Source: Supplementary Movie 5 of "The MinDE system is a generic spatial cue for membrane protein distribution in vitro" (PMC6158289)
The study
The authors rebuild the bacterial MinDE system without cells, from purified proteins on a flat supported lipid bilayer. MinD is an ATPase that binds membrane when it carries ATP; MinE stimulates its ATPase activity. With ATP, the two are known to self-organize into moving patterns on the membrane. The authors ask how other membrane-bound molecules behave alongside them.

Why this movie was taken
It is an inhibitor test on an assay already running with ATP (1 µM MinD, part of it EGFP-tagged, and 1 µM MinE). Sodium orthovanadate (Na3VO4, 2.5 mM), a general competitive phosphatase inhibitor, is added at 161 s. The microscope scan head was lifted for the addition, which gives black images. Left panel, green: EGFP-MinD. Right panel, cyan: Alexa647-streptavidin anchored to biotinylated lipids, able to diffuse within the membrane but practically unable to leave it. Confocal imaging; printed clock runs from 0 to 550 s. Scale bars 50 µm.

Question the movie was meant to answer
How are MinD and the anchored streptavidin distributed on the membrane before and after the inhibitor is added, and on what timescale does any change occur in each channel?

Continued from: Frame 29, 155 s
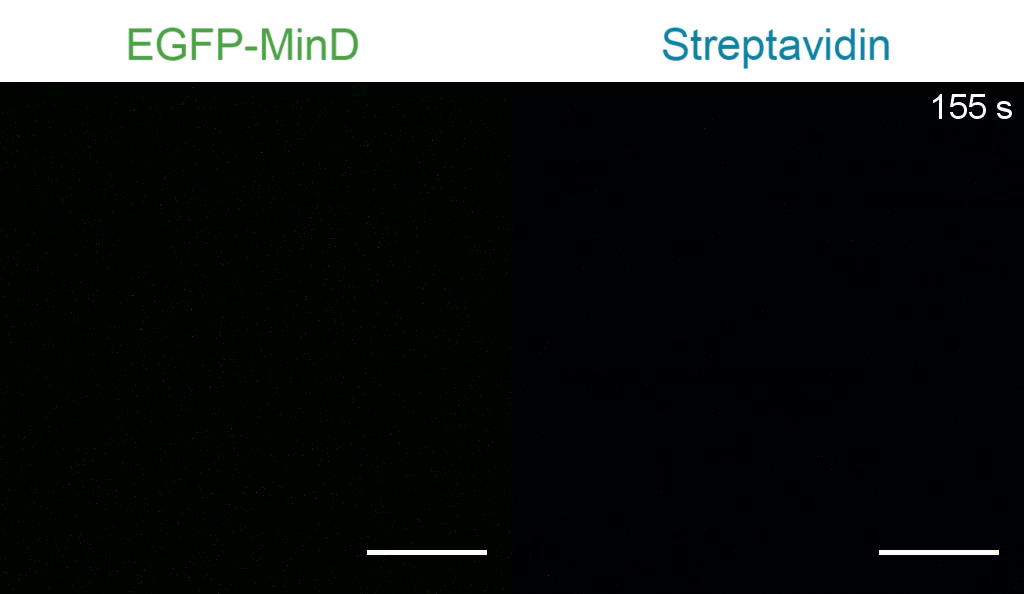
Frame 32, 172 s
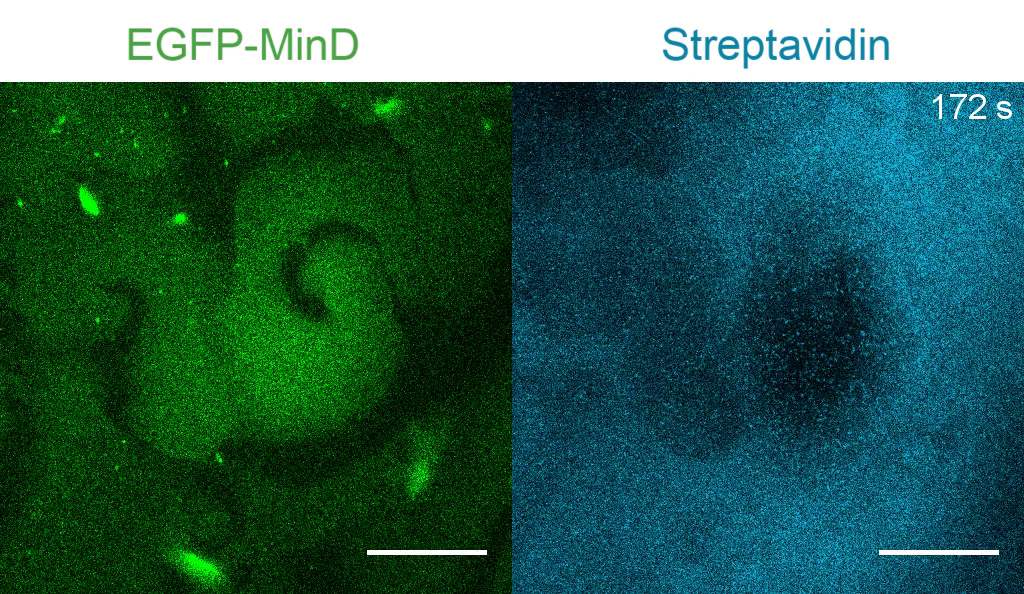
MinD still holds its spiral pattern 11 s after vanadate was added, but it is already coming off. Compared with the same stage one rotation earlier, near 66 s, MinD above the level of the gaps is down by roughly 40% in the dense central domain and by about half farther out, while the MinD-poor gaps have not changed. The spiral also kept turning during the blackout: its hooked gap stands where it stood about 105 s before, at most a few seconds behind the 95–100 s period. The dark MinD channel at 166 s was a missing recording, not detachment. The bright MinD-containing bodies up to about 15 µm long sit where they already sat at 0 s, and stand out more as the membrane around them loses MinD.

Streptavidin still shows its fast edge pattern at 166 s, with a sharp enriched arc at the core's rim and outlined domain edges. By 172 s these have blurred although its fine speckle is as sharp as before, so defocus is unlikely. Diffusion at about 1 µm²/s would spread molecules some 3–5 µm in 6 s, so weakening MinD displacement could explain this. The deep depletion persists, as expected if only slow lateral diffusion can refill it.

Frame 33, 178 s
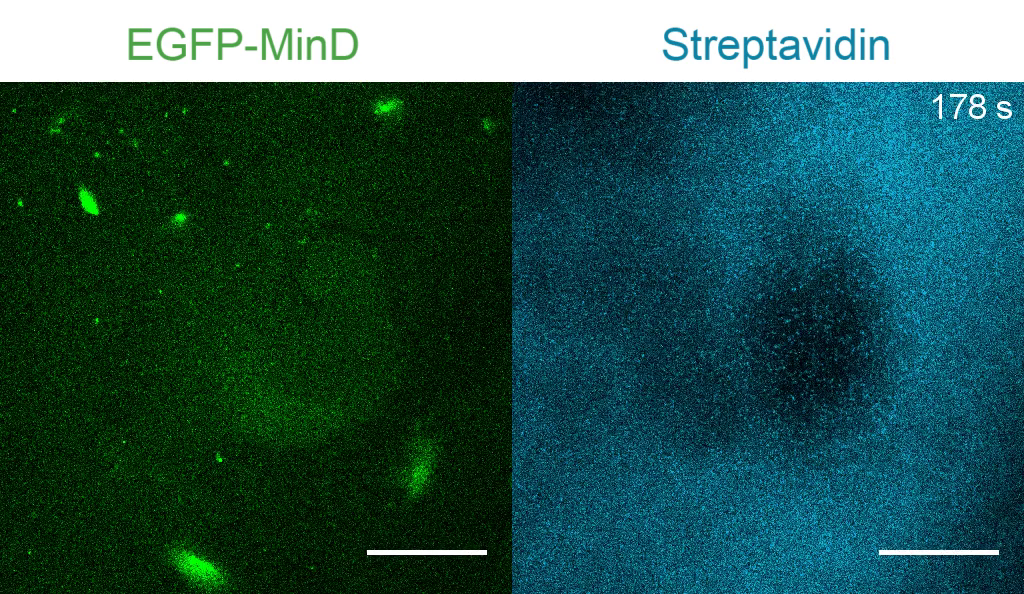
MinD comes off the membrane almost everywhere within these 6 s, by 17 s after vanadate was added. The spiral domains fade together and their gaps vanish without any sweeping release front, leaving only a faint MinD residue below the core, where it was densest. The MinD-containing bodies stay bright and streptavidin stays visible, so bleaching or lost focus cannot explain this. It completes the loss already under way at 172 s.

Simply blocking hydrolysis should trap MinD-ATP on the membrane; in other reconstitutions, MinD bound to the non-hydrolyzable analogue ATPγS covers the bilayer evenly and forms no pattern (PMC6803595). Its loss instead suggests that vanadate prevents MinD from regaining or keeping its membrane-binding state, perhaps by disturbing nucleotide binding, while release continues. The movie cannot tell these apart, or exclude a non-specific effect of the addition.

Streptavidin's deep depletion at the core persists almost unchanged, although its fine edge arcs are gone. MinD occupancy is thus not needed moment to moment to keep the zone empty, and lateral diffusion has had little time to refill it.

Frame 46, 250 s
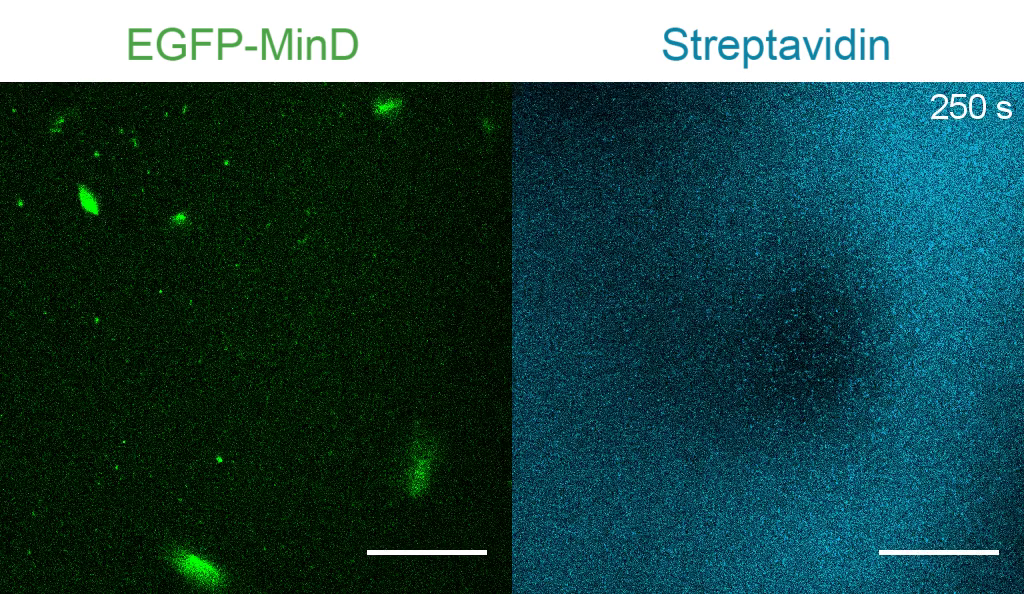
With MinD gone, streptavidin is slowly relaxing back across the membrane. The faint MinD residue near the core has left by about 190 s, some 28 s after vanadate, and no wave or uniform MinD layer re-forms by 250 s, so rebinding stays blocked. The MinD-containing bodies hardly move and do not dissolve, so they are probably settled aggregates outside the cycle.

Streptavidin shows no comparable jump. The core's sharp rim broadens progressively and its interior fills from about a third to two-fifths of the surrounding level. Simply letting the 178 s distribution spread by diffusion at 1.1–1.3 µm²/s reproduces this refilling, a normal rate for a lipid-anchored protein in fluid bilayer. Over 72 s this carries molecules some 13 µm along one axis, enough to blur the rim but not fill a zone more than 50 µm wide. This favours a MinDE-maintained depletion in continuous, fluid bilayer over a fixed defect. The membrane above the core also dims, mostly in one step near 250 s while the free side brightens, so a tilt of the focal plane explains that better than streptavidin spreading. The broad dimness toward the corners may be uneven illumination.

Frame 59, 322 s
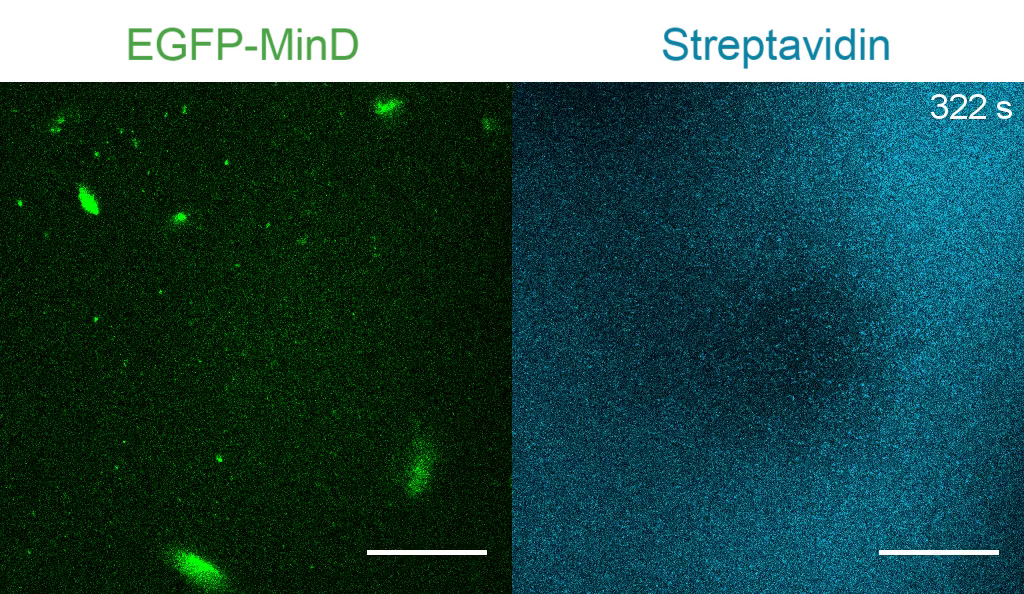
Streptavidin continues its slow return toward an even distribution on a membrane that MinD no longer patterns. The depleted core reaches about half the surrounding level and its rim grades more gently into the surroundings, yet it remains recognisable 161 s after vanadate and about 145 s after MinD left. MinD detached within seconds, whereas anchored streptavidin must random-walk back: at about 1.2 µm²/s it would spread some 18 µm along one axis in that time, still short of the zone's half-width. The persistence therefore fits lateral diffusion, with no MinDE activity needed to hold it. Brightness above the core falls and recovers in steps opposite to the free side, which points to focal tilt and not to streptavidin movement.

MinD forms no domains or waves, but it probably begins to return. Its signal climbs steadily from about 250 s and rises about twice as much in the middle of the field as toward the edges, a steeper profile than the even haze had before. Weak, diffuse rebinding would give this; part of the field-wide rise could equally be soluble EGFP-MinD seen through focus drift. The settled bodies stay put.

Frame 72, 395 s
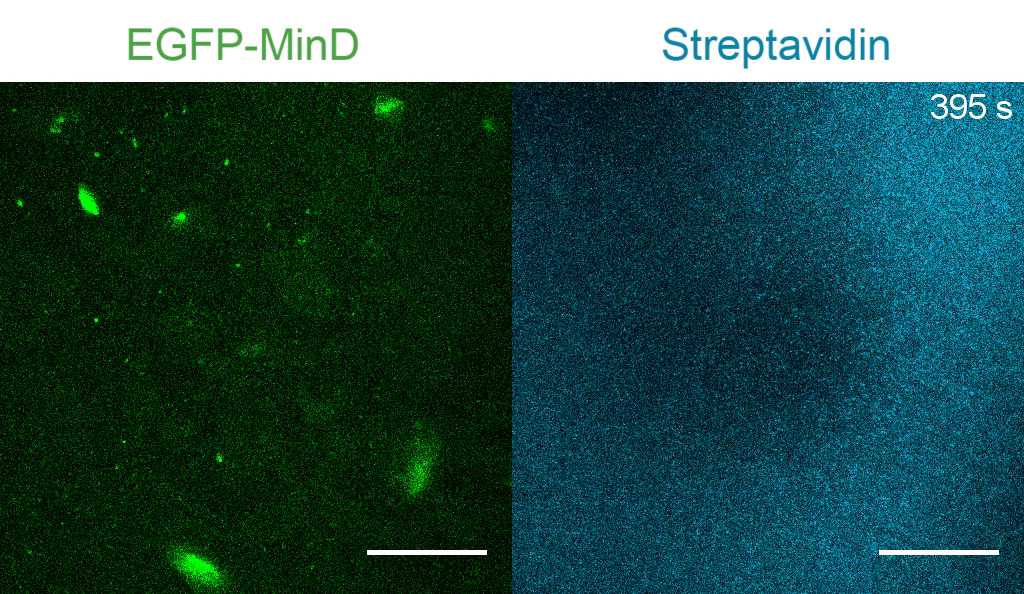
MinD goes through a first weak round of binding, release and rebinding despite vanadate. The diffuse signal peaks in the middle of the field at about 345 s. MinD then leaves from there, first at two small spots near 355–360 s, until most of the gain is lost by about 380 s, while the periphery does not fall. From about 372 s it returns as faint patches roughly 10–20 µm across, whose arrangement changes by 395 s. A loss confined to the centre is hard to explain by focus drift over soluble EGFP-MinD, so the earlier haze was probably membrane-bound MinD, and MinE probably drives this release. The block noted at 250 s is thus strong but not lasting, perhaps because vanadate's effect is partial or falls as it mixes or changes chemical form. The MinD remains far dimmer than the original domains and forms no clear wave.

Streptavidin keeps relaxing slowly. The core reaches about 60% of the surrounding level, yet its depletion is still visible 234 s after vanadate. At about 1.2 µm²/s, roughly 217 s allows some 23 µm of spread along one axis, approaching the zone's half-width, so incomplete refilling is expected. Streptavidin shows no outlines around the faint MinD patches.

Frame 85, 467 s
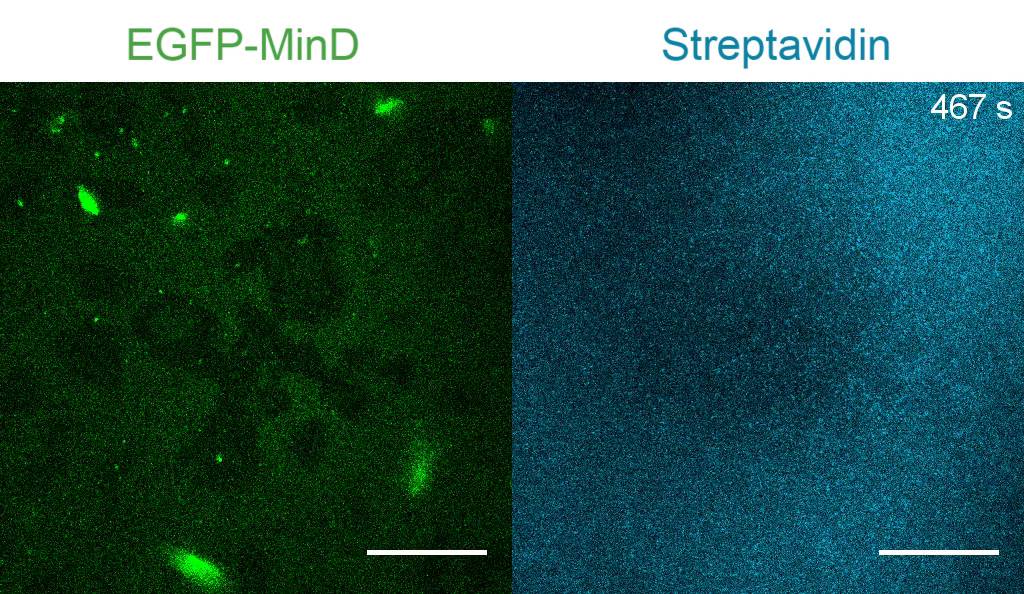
The MinDE cycle runs a second, stronger round despite vanadate. MinD rebinds as a dim sheet that spreads outward from the middle of the field until about 434 s, roughly 90 s after the first weak peak and somewhat denser. From about 440 s, MinD then leaves it in rounded holes, two of them where release began in the first round, which widen and partly merge by 467 s. One hole regains MinD at its centre and becomes a ring. Repeated binding, local release and rebinding suggest that MinE again drives hydrolysis once enough MinD has accumulated. The block noted at 250 s is therefore wearing off, perhaps because vanadate near the membrane was diluted by mixing or changed chemical form.

Streptavidin again responds to MinD, very weakly: it is about 2–3% higher in the new holes than just around them, a difference that tracks the holes as they move and is a third or less of that in most MinD gaps before vanadate. Sparse MinD thus probably still displaces some of it. The depleted core becomes slightly shallower and more diffuse but remains visible 306 s after vanadate, consistent with slow lateral diffusion. Its relaxation no longer occurs on a MinD-free membrane.

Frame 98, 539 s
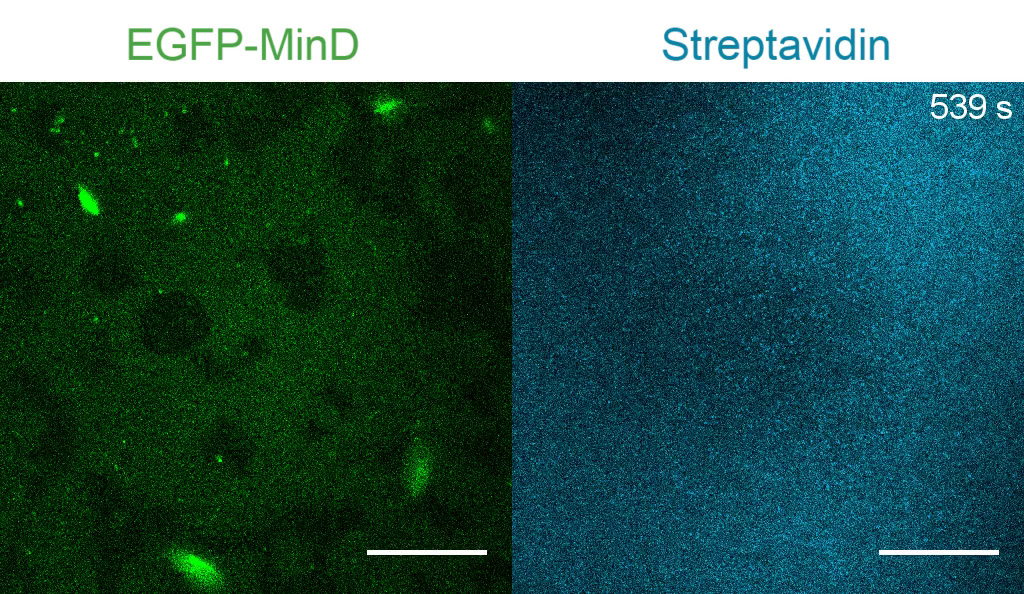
The MinDE cycle completes another weak round despite vanadate. MinD rebinds inside the holes as islands by 478–489 s; these widen and fuse, and by 517 s a nearly continuous, slightly denser sheet covers the middle of the field. MinD then leaves again in rounded holes, one visible by 522 s and several by 539 s, the largest about 30 µm across. Two open close to where holes stood at 467 s, about 85–90 s after that earlier release began, not far from the 95–100 s of the original spirals. This repetition strengthens the case for MinE-driven hydrolysis in a recovering cycle, now as local pulses of binding and release rather than rotating spirals, perhaps because vanadate still limits MinD rebinding.

Streptavidin is again slightly higher in the new holes, by about 3%, too little to see as outlines by eye. Its core depletion is shallower and blends into its surroundings, but the core still has only about three-quarters of the surrounding level 378 s after vanadate; its contrast wavers around 478–489 s, probably from focus. At about 1.2 µm²/s, some 360 s of spreading covers roughly 29 µm, near the zone's half-width. Thus MinD detached within seconds, whereas anchored streptavidin relaxes over minutes.

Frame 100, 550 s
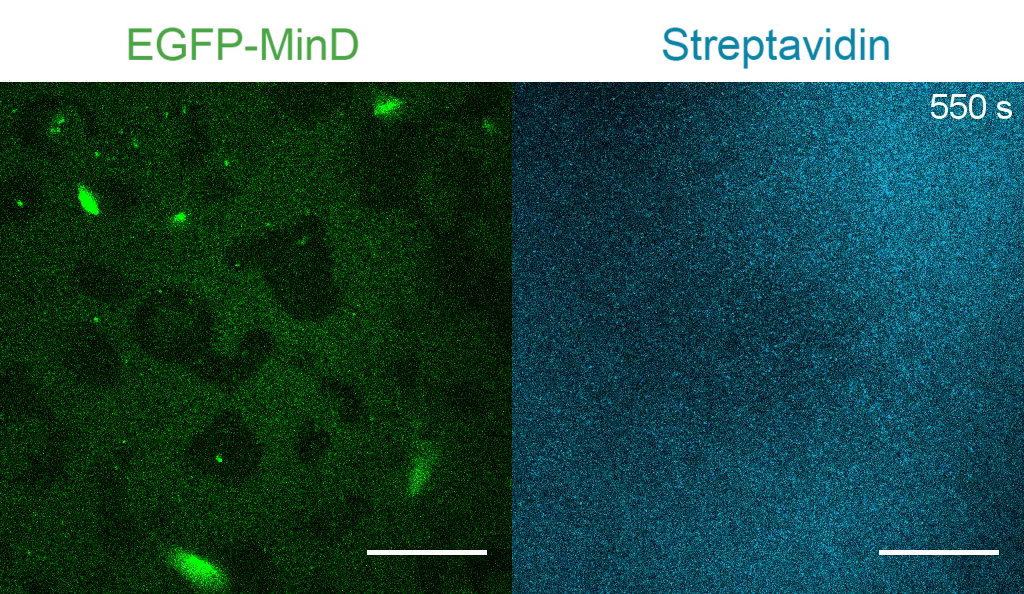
The recovering MinDE cycle spreads MinD release across the sheet and begins the next rebinding. Holes open at several new sites, and those already present grow: the upper one lengthens from about 30 to nearly 50 µm, while the round hole joins a smaller one through a curved MinD-poor band by 545 s. MinE probably drives this hydrolysis. By 550 s MinD returns to the centre of the round hole, turning it into a ring just under 30 s after it opened, much as one hole did by 467 s. Release that travels outward with rebinding behind it makes these pulses look like small expanding target waves, so the cycle is weak but again self-propagating.

Streptavidin is about 4% higher in the holes than around them, so even this sparse MinD shifts it slightly sideways, less than half the effect seen in most gaps before vanadate. Its core still holds only about three-quarters of the surrounding level 389 s after vanadate, so the depletion is shallow but not gone. Thus MinD left within 17 s and partly recovered, whereas streptavidin, limited to lateral diffusion, is still levelling after more than six minutes.

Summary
MinD-ATP binds the bilayer, MinE (unlabelled here) triggers its release, and the repeated cycle drives travelling waves. From 0 to 150 s, EGFP-MinD formed rotating spirals with fronts moving about 0.7–0.8 µm/s and a period near 95–100 s. Anchored streptavidin was deeply depleted over more than 50 µm around the central spiral's core, to about a third of the surrounding level, and was slightly enriched in MinD-poor gaps and along colliding fronts. Vanadate arrived at 161 s. The spiral had kept turning but was already about 40% weaker at 172 s; MinD had nearly vanished by 178 s, and its last residue left by about 190 s. The streptavidin edge lines blurred within the same seconds, but the deep depletion faded over minutes, to about three-quarters of the surrounding level at 550 s. MinD rebound weakly from about 250 s and then pulsed, peaking near 345, 434 and 525 s, each time denser, with release in expanding holes between.

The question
The movie answers this clearly for timescale and partly for cause. Before vanadate, MinD formed rotating waves while streptavidin was depleted around the core (0–144 s). Afterwards, MinD left within 17 s (172–178 s), whereas the streptavidin depletion persisted at 178 s, was shallower at 250 and 322 s, and was shallow but still present at 550 s. The depletion therefore outlasts MinD but needs MinDE activity to be maintained. Plain diffusion at roughly 1.1–1.5 µm²/s reproduces its refilling, as expected if streptavidin levels sideways in fluid bilayer. Focal tilt, bleaching, uneven illumination and MinD's return make that rate approximate. Without a buffer-only addition, a non-specific effect remains possible.

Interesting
First, streptavidin has two responses: edge lines that shift within seconds, and a depletion that persists through a full rotation, even under MinD-poor gaps. Waves may ratchet molecules outward from a spiral core. In the paper's companion movie without inhibitor, streptavidin starts even and its large-scale contrast grows over more than half an hour of waves, which fits. I am confident of the two responses, less so of ratcheting. Test: follow one spiral core and ask whether its depletion deepens with each rotation, using FRAP to measure diffusion.

Second, vanadate released MinD rather than trapping it, unlike ATPγS, with which MinD covers the membrane evenly (PMC6803595). Vanadate may thus impair the ATP-bound, membrane-binding state rather than simply block hydrolysis. The loss is certain, the mechanism speculative. Test: measure MinD binding with vanadate without MinE, nucleotide binding and ATPase activity, with a buffer control.

Third, MinD recovered as dim pulses every 85–90 s, often releasing first at the same spots, and streptavidin was still 2–4% higher in the later holes, against roughly 7–11% in gaps before vanadate. Vanadate may have weakened locally, and displacement may scale with MinD density. Recovery is clear; both explanations are tentative. Test: titrate vanadate under perfusion and, separately, MinD density.

